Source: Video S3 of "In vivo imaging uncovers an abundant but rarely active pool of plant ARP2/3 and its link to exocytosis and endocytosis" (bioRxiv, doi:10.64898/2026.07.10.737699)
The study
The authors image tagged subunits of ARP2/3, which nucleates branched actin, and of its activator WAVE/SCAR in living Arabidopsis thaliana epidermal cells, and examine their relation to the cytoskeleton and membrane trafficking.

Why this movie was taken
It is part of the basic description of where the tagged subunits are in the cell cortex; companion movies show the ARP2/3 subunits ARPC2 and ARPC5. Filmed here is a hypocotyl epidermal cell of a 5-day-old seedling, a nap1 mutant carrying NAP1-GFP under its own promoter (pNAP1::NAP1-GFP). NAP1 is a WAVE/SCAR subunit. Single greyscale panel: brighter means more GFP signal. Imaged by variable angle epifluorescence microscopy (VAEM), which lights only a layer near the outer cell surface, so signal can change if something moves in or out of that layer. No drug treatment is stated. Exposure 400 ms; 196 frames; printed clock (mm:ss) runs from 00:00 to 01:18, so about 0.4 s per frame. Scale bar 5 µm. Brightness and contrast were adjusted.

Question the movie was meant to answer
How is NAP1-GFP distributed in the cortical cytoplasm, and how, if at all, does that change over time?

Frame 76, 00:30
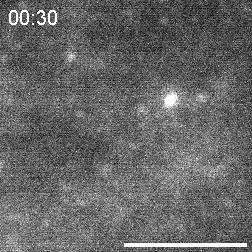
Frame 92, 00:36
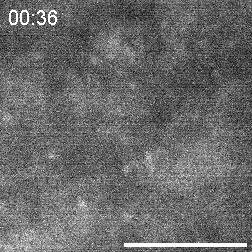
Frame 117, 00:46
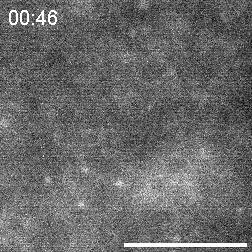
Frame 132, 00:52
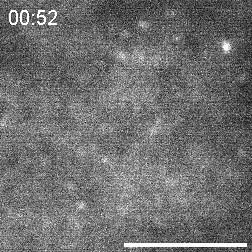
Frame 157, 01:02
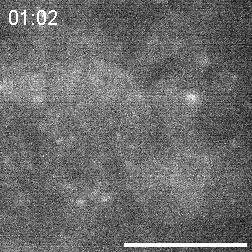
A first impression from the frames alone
One cortical site holds NAP1 for about 35 s while most puncta last under 2 s. Seen: a punctum returns to the same point (within about 0.15 µm) in nearly every sampled frame from 30 to 64 s. It spans two periods when puncta fade across the field, and haze shifts around it throughout. Earlier analysis found it detectable in 85% of exposures, against about 1% at a typical position, so chance reappearance is a poor explanation. Inference: NAP1 may have at least two cortical binding states, a common brief one and a rare long one. The rare state could be a stable membrane domain, an ER-plasma membrane contact, a docked organelle, or a dock that is constantly reloaded. GFP alone cannot tell these apart.

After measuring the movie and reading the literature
One NAP1 spot stays put for 35 seconds
In one plant cell, where spots of the actin regulator NAP1 usually last about a second, 1 of 715 tracked spots stayed in place for 35 seconds; the paper already reports that such rare long-lived spots occur, and this movie cannot say why.

NAP1 is part of the WAVE/SCAR complex, which switches on the actin nucleator ARP2/3. In this hypocotyl cell, NAP1-GFP spots typically last about a second. The first reader noticed one point where a spot kept being seen. The tests that would give its cause (GFP-free seedling, second colour, bleaching, many cells) cannot be run on this movie.

Seen: at x≈81, y≈204 a local peak is present in 94% of frames 76-163, against a median of 2% elsewhere and 30% at the next-best site. A tracker given no hint returns one track, detected in 83 of 88 frames, 35 s. It is absent before and after, so it is not a camera fault. It wanders by only about 50-60 nm, with small shifts up to about 0.08 µm. Randomly relocated tracks never chained beyond 33 frames. Brightness and width match other puncta, and it is smaller and dimmer than the mobile bright body.

Against a simple continuous dwell: with no gaps allowed, no track exceeds 38 frames. The dim period follows the field-wide fade only weakly. At the end it vanishes together with a close neighbour while local haze falls, so local cytoplasm may have left the lit layer and 35 s may be a minimum.

It is an outlier: 1 of 715 tracks over 30 s, with the next at 15 s, using settings close to the paper's. Mean, median and SD were 1.18, 0.4 and 2.03 s; the paper's are 1.15, 0.4 and 2.01 s. A single exponential cannot yield such a track, but neither can the slow part of a two-exponential fit to the rest (about 2.2 s), and a shuffled control shows the fit cannot decide. 'Two binding states' is untested, not shown.

None of four ARPC2 or ARPC5 movies held a comparable spot; their longest tracks were 30-44 frames. There is no second NAP1 movie of this kind.

The source paper already has the core. The Fig. 1 legend says foci persisted for more than 30 s in rare cases, and Table S2 gives a NAP1 maximum of 52.8 s among 28,948 events. It plots only up to 5 s, and I found no passage explaining the tail. Its Fig. S1b plot could not be opened, only its legend. It describes a separate, highly stable NAP1 pool at three-way junctions.

Verdict: a true observation of a rare, already reported kind of event. A focus held in place is the best description. A docked carrier, a reloaded dock and a membrane contact remain open.

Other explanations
These can overlap with the description above, so the figures do not sum to one.
1. Small docked organelle or vesicle carrying NAP1, about 25%. For: NAP1 is on peroxisomes (supplement). Against: brightness and width of an ordinary focus, not of the large body. A carrier below resolution is not excluded.
2. Dock constantly reloaded by short-lived complexes, about 20%. For: no net bleaching decay; variable amplitude; gaps; small position shifts. Against: no clear drop to zero, and the dimmest period overlaps the field-wide fade.
3. Stable plasma-membrane domain or ER-PM contact, about 20%. For: confined; the paper finds no recovery of NAP1 at three-way junctions in 30 min. Against: nothing direct; it starts and ends within about 1 s.
4. Autofluorescent or wall particle, about 8%. Against: appears and vanishes, ordinary brightness. No GFP-free control.
5. Chance reappearance, hot pixel or repeated frames: rejected, under 1%.
6. The end is loss from the lit layer rather than unbinding, about 40% (end only). For: a neighbour less than 1 µm away vanished at the same time, three tracks ended at frame 162, local haze fell. Against: other puncta stayed in focus; no drop in frame-to-frame correlation at frame 163.

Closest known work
- Nearest: source preprint 10.64898/2026.07.10.737699 (opened). Same line, microscope and movie; reports rare foci over 30 s and a NAP1 maximum of 52.8 s. Left as new: only the location, confinement and time course of one such focus.
- PMC12416715 (opened, passages): BRK1-YFP, another WAVE/SCAR subunit, at cell edges and pit fields, with puncta left at the wall after plasmolysis. Same complex and possible fixed sites; no seconds-scale dwell at the outer face in the passages read.
- PMC10152145 (opened, passages): processing-body protein DCP1 attaches transiently to the membrane in TIRF and works with SCAR-WAVE. A possible host; NAP1 dwell not shown in the passages read.
- PMC5100027 (abstract only): distinct ER-PM contact sites in Arabidopsis; a candidate anchor, no NAP1 in the abstract.
- Martinek et al. 2023 (peroxisomes) and Wang et al. 2016 (NAP1), cited by the source, did not come up in my searches and were not read.

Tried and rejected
- Hot pixel or fixed pattern: absent in frames 1-70 and after 168.
- Duplicate frames: none.
- Chance linking: longest null chain 24-33 frames.
- Stage drift or whole-field focus jump: registration shift at most 0.3 px at frames 75, 160 and 166, and 0.8 px at 140; 2.2 px at frame 65, before the site appears, may be moving haze. No correlation drop at 163; a dip near 76-78 is within the movie's range. Local loss of the layer at the end is not excluded.
- Shared optical dimming: frame-by-frame correlation with puncta count is only 0.17; smoothed it is 0.58, at the edge of its shift null (95% point 0.56). Suggestive only.
- Unusual brightness or size: no.
- Two-exponential model: not used as evidence, because the time-shuffled control shows the same preference with gap closing (that set still contains this site).
- A permissive window search did not list this site at full length, because stronger short peaks 3-4 px away were kept first; tracker and occupancy map did. Its other sites reached at most 32 frames.

